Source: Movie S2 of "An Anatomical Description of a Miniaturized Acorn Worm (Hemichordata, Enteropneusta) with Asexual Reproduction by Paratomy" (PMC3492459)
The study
The authors collect tiny acorn worms (Hemichordata, Enteropneusta) from coral sand on reefs in Belize and Bermuda. They describe the anatomy with live light microscopy, electron microscopy, sections and antibody staining, and place the animal in a family tree using DNA.

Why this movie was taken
It is part of the basic description of the living animal. It is a colour light-microscope recording through a compound microscope (frame label "Meioglossus LM live"), single panel, at more than one magnification. The animal is wild-caught and untreated, with no stain or fluorescent marker, so colours are natural: the body is hyaline (glassy) and the gut yellow. The body has a front proboscis, then a collar, then a trunk; a short tail behind the anus holds oval glands. Measured animals are 260 to 611 µm long. Collecting site, exact optics (DIC or phase contrast), frame interval and scale are not given for this movie.

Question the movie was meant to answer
What can be seen in the living animal of its body organisation, surface activity, gut and its contents, and any signs of reproduction?

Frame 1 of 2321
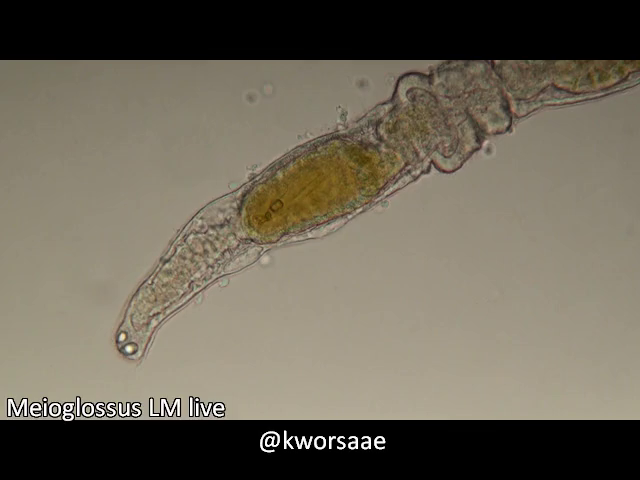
Meioglossus psammophilus is an acorn worm small enough to live between coral sand grains. Like other enteropneusts it has a proboscis, a collar and a gut-bearing trunk, which ends here in a tail with oval glands. In related species epidermal cilia move the animal and its food, while gland cells supply the mucus. The film asks what a living, unstained animal reveals of this plan: its surface activity, gut contents and any reproduction.

The tapering free end is probably the tail, because its interior is packed with oval or granular bodies, probably including the glands, and two highly refractile bodies sit at the tip. In front of it the trunk holds a distended yellow gut sac whose sharply outlined boxy inclusion may be a swallowed diatom. Farther forward the gut narrows and enters bulging, collar-like folds set off by deep constrictions.

Yellow, gut-like tissue continues beyond those folds, where a single worm should have only a proboscis. The folds could therefore be a new head region forming within a trunk, as in asexual fission, although bending or contraction could also bunch the body this way. Small clear blobs lie along the epidermis, perhaps held in mucus. One still frame cannot show ciliary beating or gut movement.

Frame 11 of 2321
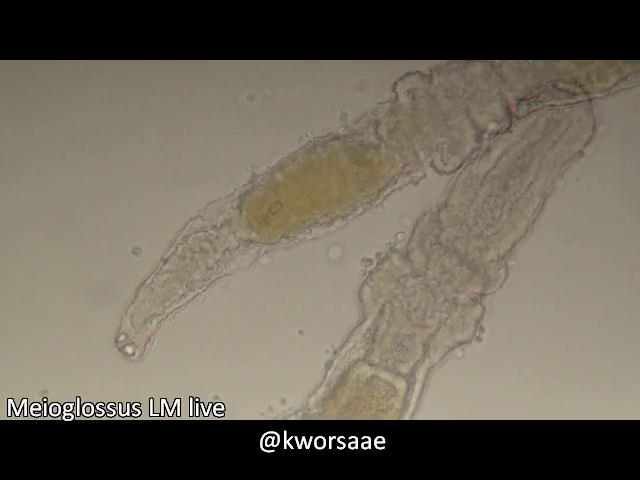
The worm does nothing visible in this interval. The tail, the swallowed inclusion and the folds hold their places while a second shot dissolves over them, so the new body is not a second worm touching the first, nor an offshoot of it.

The incoming shot probably shows a front end, of this worm or another. A long, blunt, glassy lobe, probably the proboscis, meets a broader region with bulging margins, which would be the collar. Behind it a paler, granular stretch, possibly the pharynx, leads to yellow gut enclosed by a clear border. Lines inside the lobe may mark the boundary between its epidermis and the internal muscle or coelom, but the overlap blurs them. Small clear bodies cling near the collar, as they did on the trunk.

If this reading is right, yellow gut begins only behind the collar. That strengthens the oddity of gut-like tissue on both sides of the folds in the first view, without proving fission.

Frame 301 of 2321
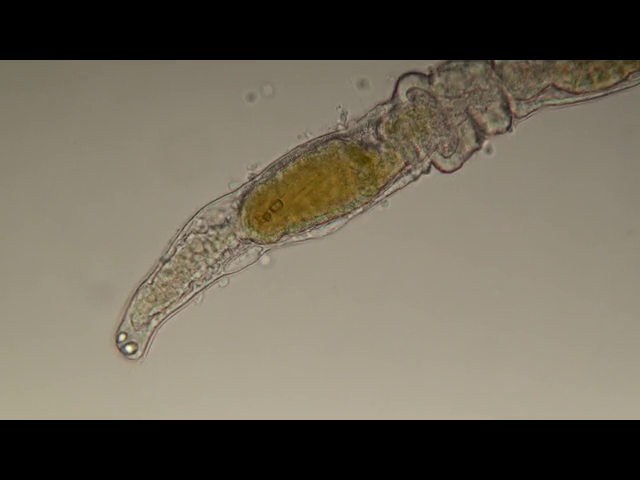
This worm carries two sets of body regions in series, which strongly suggests paratomy: asexual fission in which a new head forms before the animal divides. As the view travels from the blunt proboscis to the tail, the skin outline continues past the collar, a paler, probably pharyngeal stretch and a granular yellow gut. The gut fades just before a deep transverse constriction. Behind it come a short clear lobe and bulging folds, probably a new proboscis and collar, then a second gut sac and the only tail. The front end in the overlapping shot therefore belonged to this same worm.

The folds keep their shape as the worm rests nearly still, which weakens the idea of passing contraction. Whether a gut canal crosses the constriction cannot be seen; if it does, the front head could still feed the rear half. The rear sac holds at least two boxy, probably diatom-like inclusions that do not shift, so no gut transport is visible.

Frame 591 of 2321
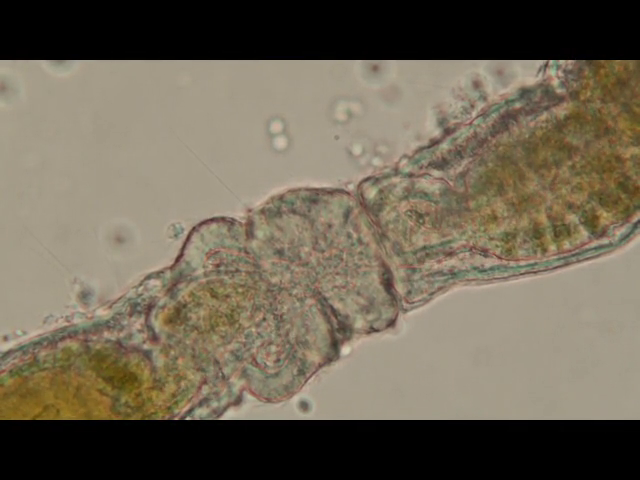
The worm's new head is already divided into distinct parts while still joined to the parent trunk, as expected of paratomy. At higher magnification, the probable proboscis behind the constriction is short and broad, filled with fine granular tissue rather than being an empty clear fold. A deep notch, sharpest on one side, sets it off from the probable collar. The collar bulges on both flanks, each bulge holding curved internal outlines that could be collar coeloms or infolded epidermis. Between them lies yellowish tissue, probably the future pharynx, leading back toward the rear gut sac.

On the parent side, the gut tapers into a paler cone with a faint oval structure inside, perhaps its narrowed hind end. Its wall shows coarse, block-like patches, probably groups of gut cells. No canal can be followed across the constriction, so a shared gut remains unproven.

The same lobes and notches persist as the focus shifts, so they are built structures rather than a contraction, and separation does not advance here.

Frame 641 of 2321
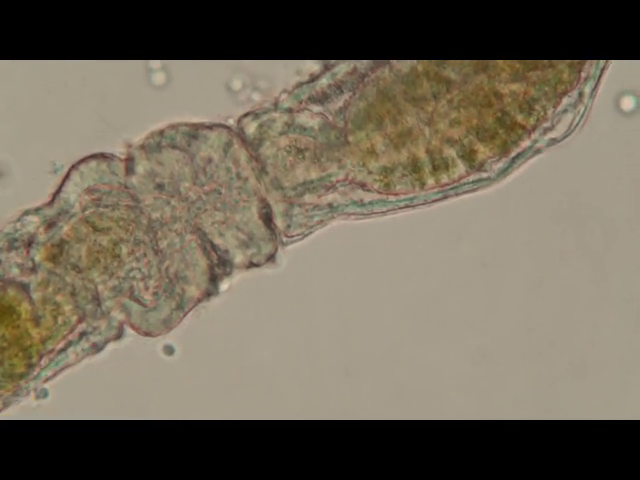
The worm's fission zone does not visibly advance here: the constriction, new proboscis and paired collar bulges keep their proportions. Worm and nearby particles shift almost together, so the movement is a change of view, not crawling.

More of the parent gut now comes into view, supporting the idea that its patches are gut cells. They stand side by side along the gut edge like a palisade, probably tall, pigment- or food-laden lining cells seen edge-on. The mottled interior shows no clear boxy inclusions like those in the rear sac. A thin clear space separates this lining from layered outer tissue, probably muscle and ciliated epidermis, which follows the bend around the gut.

One loose particle beside the collar slips slightly rearward relative to the body. Epidermal cilia could drive that, but so could passive drift; cilia themselves are unresolved. The faint oval in the parent's hind end blurs, probably through focus, leaving its identity uncertain.

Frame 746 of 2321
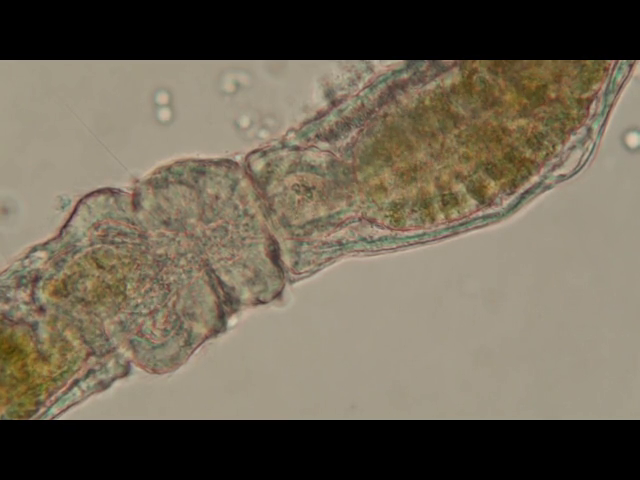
The worm's skin is probably moving water rearward. The loose particle noted beside the new collar passes tailward along the flank and is lost from view, while the body and a pair of particles nearby keep their relative positions. It travels in bursts rather than steadily. Its largest steps come while the view is shifting, when disturbed water could carry it, but it keeps advancing after the view has come to rest. A local current from epidermal cilia explains that last stretch better than drift of the whole chamber, and Meioglossus is known to be ciliated all over (PMC11039715). Particles that stay put may be stuck to glass or mucus, and individual cilia are still unresolved.

The constriction and new head do not visibly advance. As focus settles, the parent's hind cone reveals nested oval outlines around a small granular cluster, probably the narrowed hindgut wall around its lumen contents; developing tail tissue is another possibility. Fine lines meet or cross the constriction at this focus, perhaps muscle or connecting tissue, but no open canal is traceable. The upright gut cells now stand out in a row, without visible gut contraction.

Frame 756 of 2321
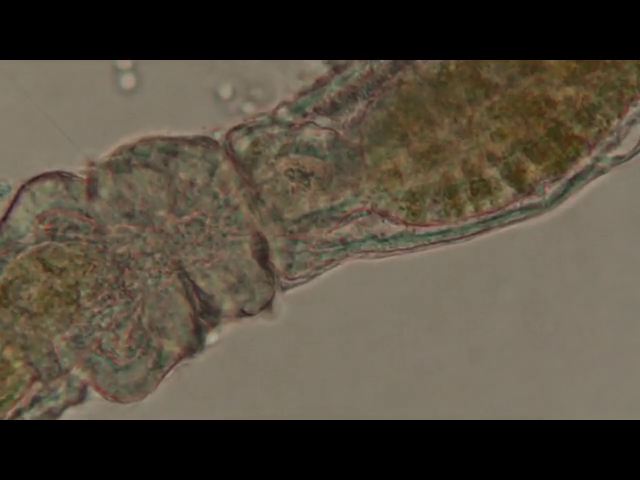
The worm's fission zone holds still. Parent gut, constriction, new head and surrounding particles all enlarge together, so this is a zoom, not growth or stretching.

The closer view refines the new collar. On one flank, a lens-shaped outline lies between the clear outer wall and the smooth-edged yellow mass. It is probably a collar coelom or a fold of the developing pharynx, and its twin on the other flank is more crumpled. The yellow mass grades forward into granular tissue that narrows toward the new proboscis, perhaps where a mouth cavity will form, though no opening shows.

The granular cluster in the parent's hind cone stays inside its nested outlines, so no contents are seen moving. A clump beside the new collar also keeps its place, probably stuck in mucus or on the glass. The fine lines at the constriction persist, but still reveal no open canal.

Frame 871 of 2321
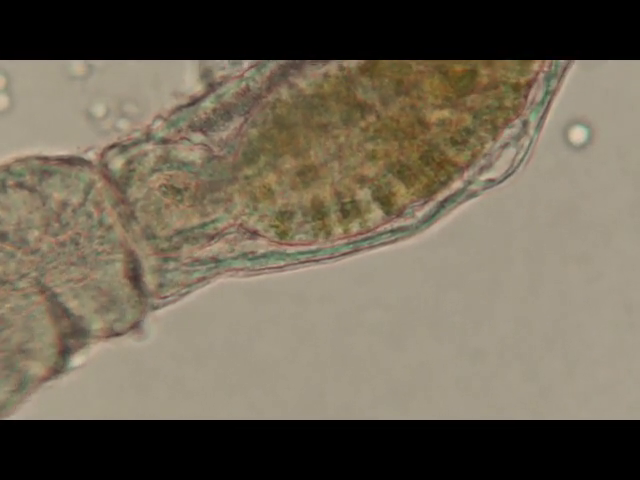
The fission zone stays quiet: the constriction, new proboscis and parent hind cone keep their shapes while the view slides forward along the parent. The granular cluster stays inside its nested outlines and the gut shows no squeezing, so neither separation nor transport is seen.

More of the parent trunk now shows how its gut sits in the body. The gut fills most of the trunk's width and its lining forms a smooth, sharply bounded edge. Where the flank turns, narrow clear pockets separate this edge from the outer layers, probably trunk coelom crossed by thin strands of muscle or mesentery. Along the opposite flank lies a dark granular band, perhaps gland-rich epidermis seen edge-on.

Fine lines run lengthwise through the parent's flank to the constriction, as longitudinal muscle fibres would. Some seem to continue into the new proboscis, so the two bodies may still share tissue, though overlap in depth could mimic this.

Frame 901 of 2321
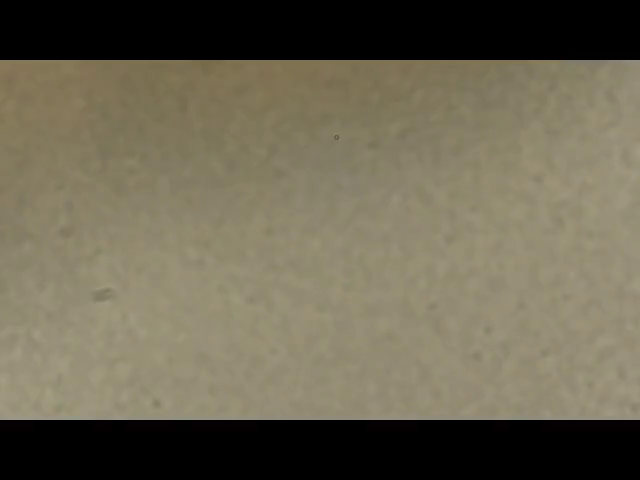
No worm anatomy can be read here: the film cuts through black to a new shot, so the fission zone leaves view without having divided on camera. Whether the next animal is the same worm, and how much time has passed, is unknown.

The new field is almost empty, but a broad, blurred brownish shadow spreads in along one edge within a few frames while the small specks stay fixed. A yellow-gutted worm lying far out of focus could tint the light this way, either gliding in on its epidermal cilia or being brought in by stage or focus movement. Uneven lighting or a sand grain could do the same. No body outline, gut edge or cilia can be resolved, so this shadow is not yet evidence of locomotion, and it neither supports nor weakens the paratomy reading.

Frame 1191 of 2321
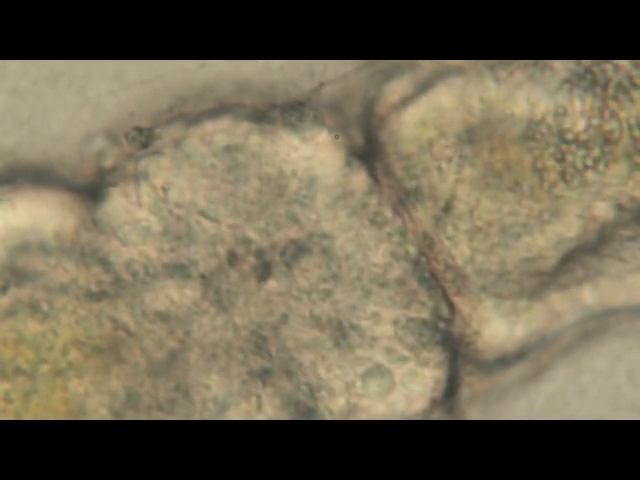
The new individual is largely walled off from its parent, yet fine strands still tie the two together, as expected of paratomy before separation. This is almost certainly the same worm: the parent's palisade of gut cells, the bump in its gut edge, the hind cone, the constriction and the new head's lobes all match the earlier shot. The gut narrows from its palisade into the pale cone. A thin, double-edged sheet, probably the two apposed skins, lies against the cone and meets both flank notches. The new proboscis begins on its other side, and the gut edge curves round near it without a visible opening.

At one focus, however, several pale lines run from the parent's flank straight across this sheet and into the new proboscis. They look like longitudinal muscle or connecting fibres, so the bodies probably still share tissue at that depth although no gut canal is seen; overlap of separate layers could look similar.

Curved lines inside the proboscis probably mark thick epidermis around developing muscle or coelom. They fade as focus moves, probably toward the surface, where rounded vesicles and granules appear in the proboscis and a refractile granular patch in the parent. These are probably epidermal gland cells. The constriction itself does not advance.

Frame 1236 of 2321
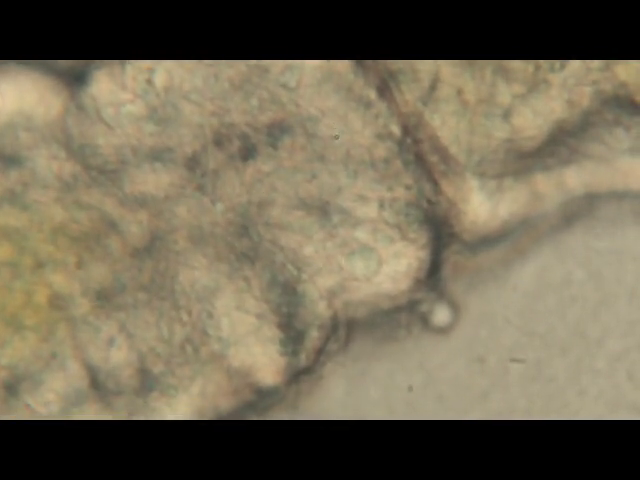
The new proboscis already has a free outer surface on this flank, with only its front face pressed against the parent, as expected of a head built before separation. As the view slides across the body, the proboscis edge continues past the parent's flank, turns a corner and ends at a second deep furrow. A clear, folded bulge, probably the new collar, begins behind it. This furrow roughly mirrors the notch on the opposite flank, so proboscis and collar are probably marked off on both sides. Separation itself does not advance.

The large round vesicle and a dark granular cluster keep their places within the proboscis, fitting gland cells and perhaps pigment or stored granules rather than moving contents. A refractile droplet stays at the proboscis corner, probably held by mucus, though a secreted drop or attached microbe is possible. A rod lying in the water nearby keeps its distance from the worm, so no ciliary current is evident here, perhaps because the rod is stuck to glass or beyond the cilia's reach.

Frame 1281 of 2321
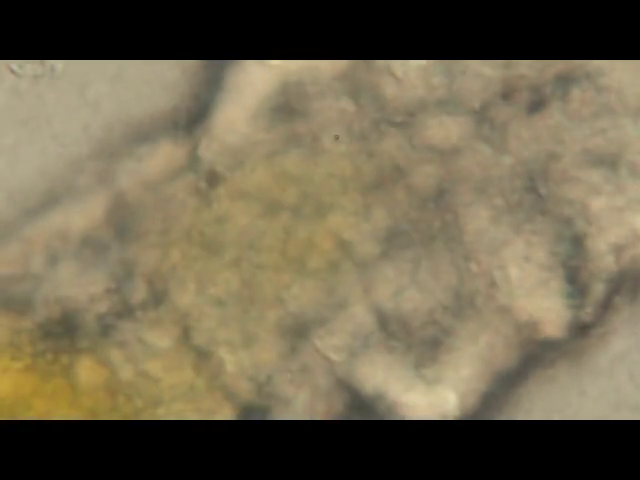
The new individual's gut becomes more strongly coloured toward the rear, as expected if its forward part is a pharynx leading into a digesting, food-laden gut. The worm first stays almost unchanged, then the view slides tailward from the proboscis furrow across the collar. There the mottled, weakly yellow mass, probably the future pharynx, seems to continue into deep yellow tissue, probably the rear gut sac. The colour may come from gut-cell pigment or stored food, and focus is too soft to prove that the lining is continuous.

On the far flank, a sharp furrow separates a clear bulge from a smoother outline behind it, and folded tissue bulges on the near flank. These are probably the collar's hind margins, so the collar seems marked off from the trunk as well as the proboscis. Other enteropneusts open gill pores near this junction, but none can be identified here. The tissues show no contraction or transport, and separation does not advance.

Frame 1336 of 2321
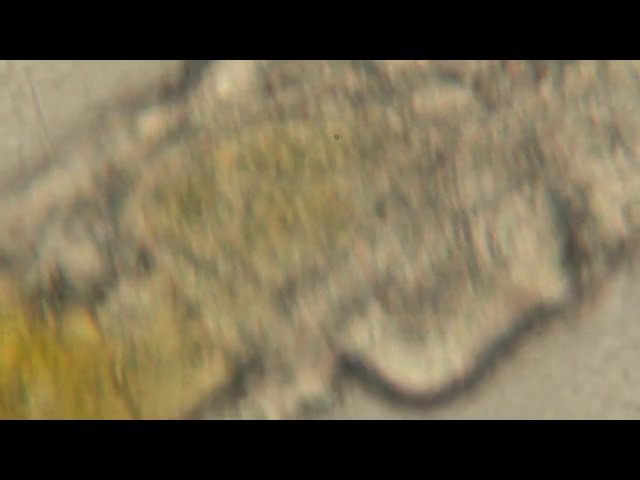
The new individual's pharynx region now appears as an organ with its own wall, which fits a gut tube being regionalised before separation. As focus passes through the tissue, a smooth, double-edged outline comes up around the yellow mass, curving along the far flank and around its hind corner. It is probably the pharyngeal lining with a coelom or muscle layer against it. A dark granular band lies between this corner and the deep yellow gut, while paler yellow tissue still links the two toward the near flank. The continuity I suggested earlier is therefore narrower, and still unproven.

The collar's near bulge comes fully into view as a rounded lobe, its clear rim, probably thick epidermis, surrounding a granular core. Behind it, a short pale fold sits between two notches, so the collar–trunk border may be more folded than a single furrow. The lobes show no clear contraction, no contents are seen moving, and separation does not advance; the final streaking is only movement of the view.

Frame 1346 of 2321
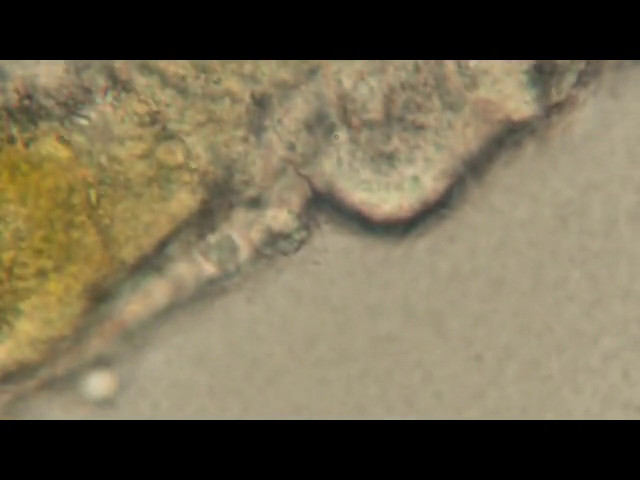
The new individual's trunk already has a body wall distinct from its gut, extending right up to the collar. As the view slides along the near flank and detail sharpens, a clear band appears between the gut's straight, dark edge and the water. It is widest behind the collar and thins tailward as the yellow gut widens toward the skin. This corrects my last note: the short pale fold is the front end of this band, and its second notch was the gut edge.

Rounded clear compartments lie in a row within the band, probably epidermal gland cells or vacuolated cells, although coelom crossed by strands could look similar. A granular refractile body at the surface beside the collar furrow may be a gland cell. A few hair-like lines project beside it, possibly cilia, but no beating can be followed.

The furrow continues inward as a narrow cleft, supporting a real collar–trunk boundary. Paler yellow tissue grades into the deeper yellow gut, but a faint line still crosses it, so continuity remains unproven. The lobe does not contract.

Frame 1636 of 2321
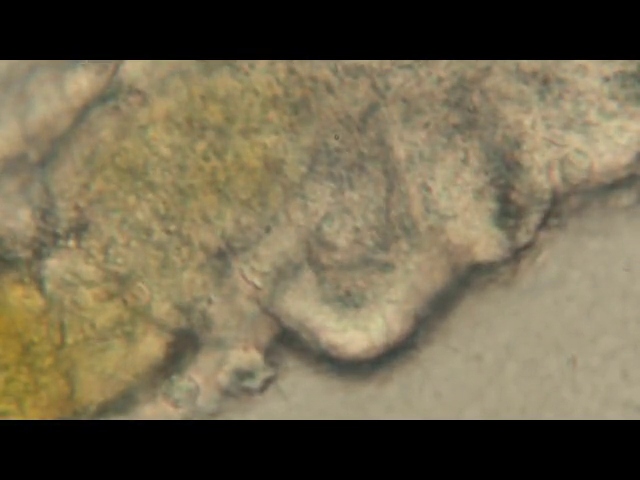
The new head's cilia are probably already beating. Hair-like lines along the furrow in front of the collar and under the new proboscis change shape from frame to frame and back again, while the sharp outline of the collar lobe beside them hardly changes. Focus drift would alter both together, so moving cilia fit better, although single strokes cannot be followed.

The new collar also contains a built inner layer, not just an outward bulge of skin. As focus passes through the near lobe, a sharp crescent appears inside it, roughly parallel to the outer surface, then softens into a flatter line. The crescent is probably the base of thick epidermis or the lining of a collar coelom; a folded pharyngeal wall or developing gill pouch could look similar, but no pore is visible. Arched folds in the opposite flank suggest a paired arrangement.

The pale, faintly striped block in front of this lobe looks like tall epidermal cells seen edge-on, and a dark granular band, probably glands or pigment, lines the furrow ahead of it. I have read this furrow as the proboscis–collar border. Adult Meioglossus has a ring of cilia there, but also a groove round the middle of the collar lined by long cilia and epidermal glands (PMC11039715), so it could be that groove instead.

The pharyngeal wall is smooth at one focus and blurred at another, so its changing outline is not contraction. Separation does not advance.

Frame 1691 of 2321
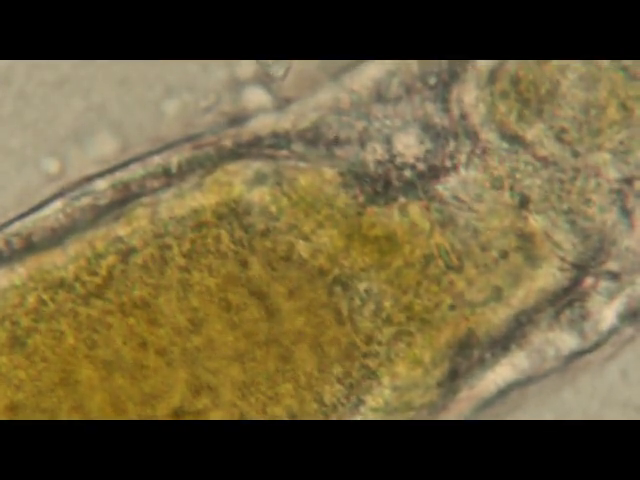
The new individual's forward gut and food-laden rear gut now look more nearly continuous, as a gut being regionalised before separation should. The collar crescent sharpens again as focus shifts, then the view slides tailward. There, paler yellow tissue widens from the pharynx region into the deep yellow gut along a smooth near edge, and the faint line I noted earlier is no longer a clear barrier. No open lumen is visible, so a passage for food remains unproven.

The deep gut has a dense brownish core inside a paler, granular margin, probably stored food or lumen contents within the lining, though thickness could add to the colour. A small refractile spindle at the gut's front stays put, perhaps a diatom or other inclusion.

The dark band at the far junction resolves into granules around clear vesicles, probably gland cells or cells in a coelomic pocket. Layered lines between gut and skin suggest muscle and epidermis. No squeezing, transport or separation is seen.

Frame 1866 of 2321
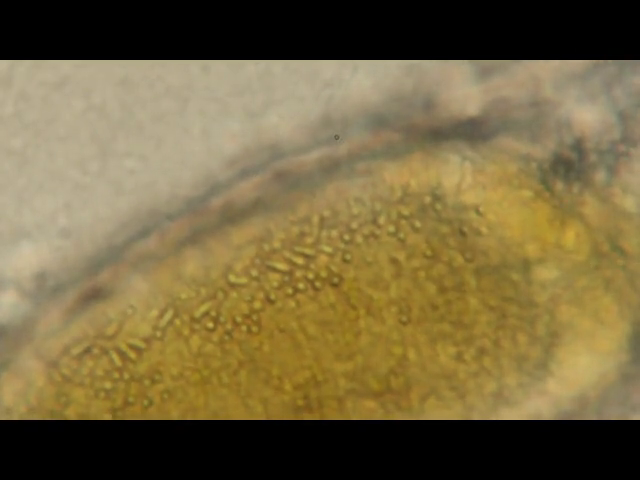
The new individual's gut lining is packed with rod-shaped inclusions, probably storage or secretory granules within tall lining cells. As focus leaves the fission zone and settles on another level of the gut, the granular margin I described resolves into these bodies. They look like short rods near the flank and like round dots farther over the gut, as rods aligned with the cells' long axes would when seen from the side and then end-on as the wall curves. A mixture of rods and spheres would look similar, and rod-shaped bacteria or symbionts living in or on the lining are also possible without a stain.

The dots overlie part of the dense brownish core, so the core is being seen through its lining; how much of its colour comes from the lining and how much from stored food or contents beneath cannot be separated here. The inclusions keep their arrangement while focus changes and the view slides tailward, so they are neither swimming nor being carried along the gut. No squeezing is visible, and separation does not advance.

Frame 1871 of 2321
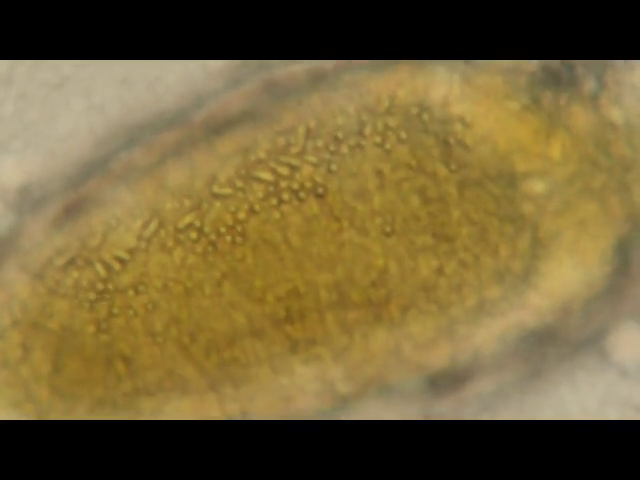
The gut sac holds still while the view slides across it toward the far flank. The rods and dots keep their pattern, and the refractile spindle at the gut's front shifts with them as one piece. This again fits inclusions anchored in tissue better than freely swimming bacteria or food being carried along.

With nearly the whole gut width in view, its dense core appears as a blunt-fronted mass surrounded by a paler yellow layer at the front and along both flanks. The core could be a cavity full of food seen through the dotted lining, with the paler layer as the gut wall in profile, or it could be a thicker, pigmented region of the lining itself. No channel can be traced from its blunt front into the paler forward tissue, so a passage from the pharynx remains unproven.

Distinct rods and dots occupy a band toward the near flank, while the rest of the core shows only finer grain. They may be confined to one region of the lining, but this focal plane may simply cut through the curved wall there.

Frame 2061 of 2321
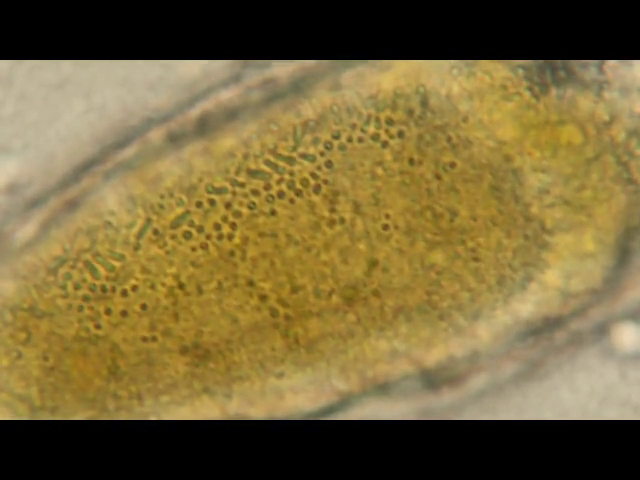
The gut tissue holds its inclusions firmly in place: the same rods and dots keep their positions and angles through repeated focus changes, with no swimming, transport or gut squeezing. Their switch between bright and dark comes from focus, so it is not secretion or digestion. It shows only that they differ optically from the surrounding cytoplasm, as dense storage granules, secretory granules or immobile bacteria would.

Small dots also appear across much of the core at some levels, so the conspicuous band I described is probably where the focal plane meets the curved lining, and inclusions may be more widespread. Neighbouring rods point in different directions, often in small groups, which weakens my idea of strict alignment with the gut cells' long axes.

At another level, finer grain replaces the rods while the skin sharpens into parallel layers along both flanks, probably epidermis over thin muscle. No passage forward from the core's blunt front can be traced.

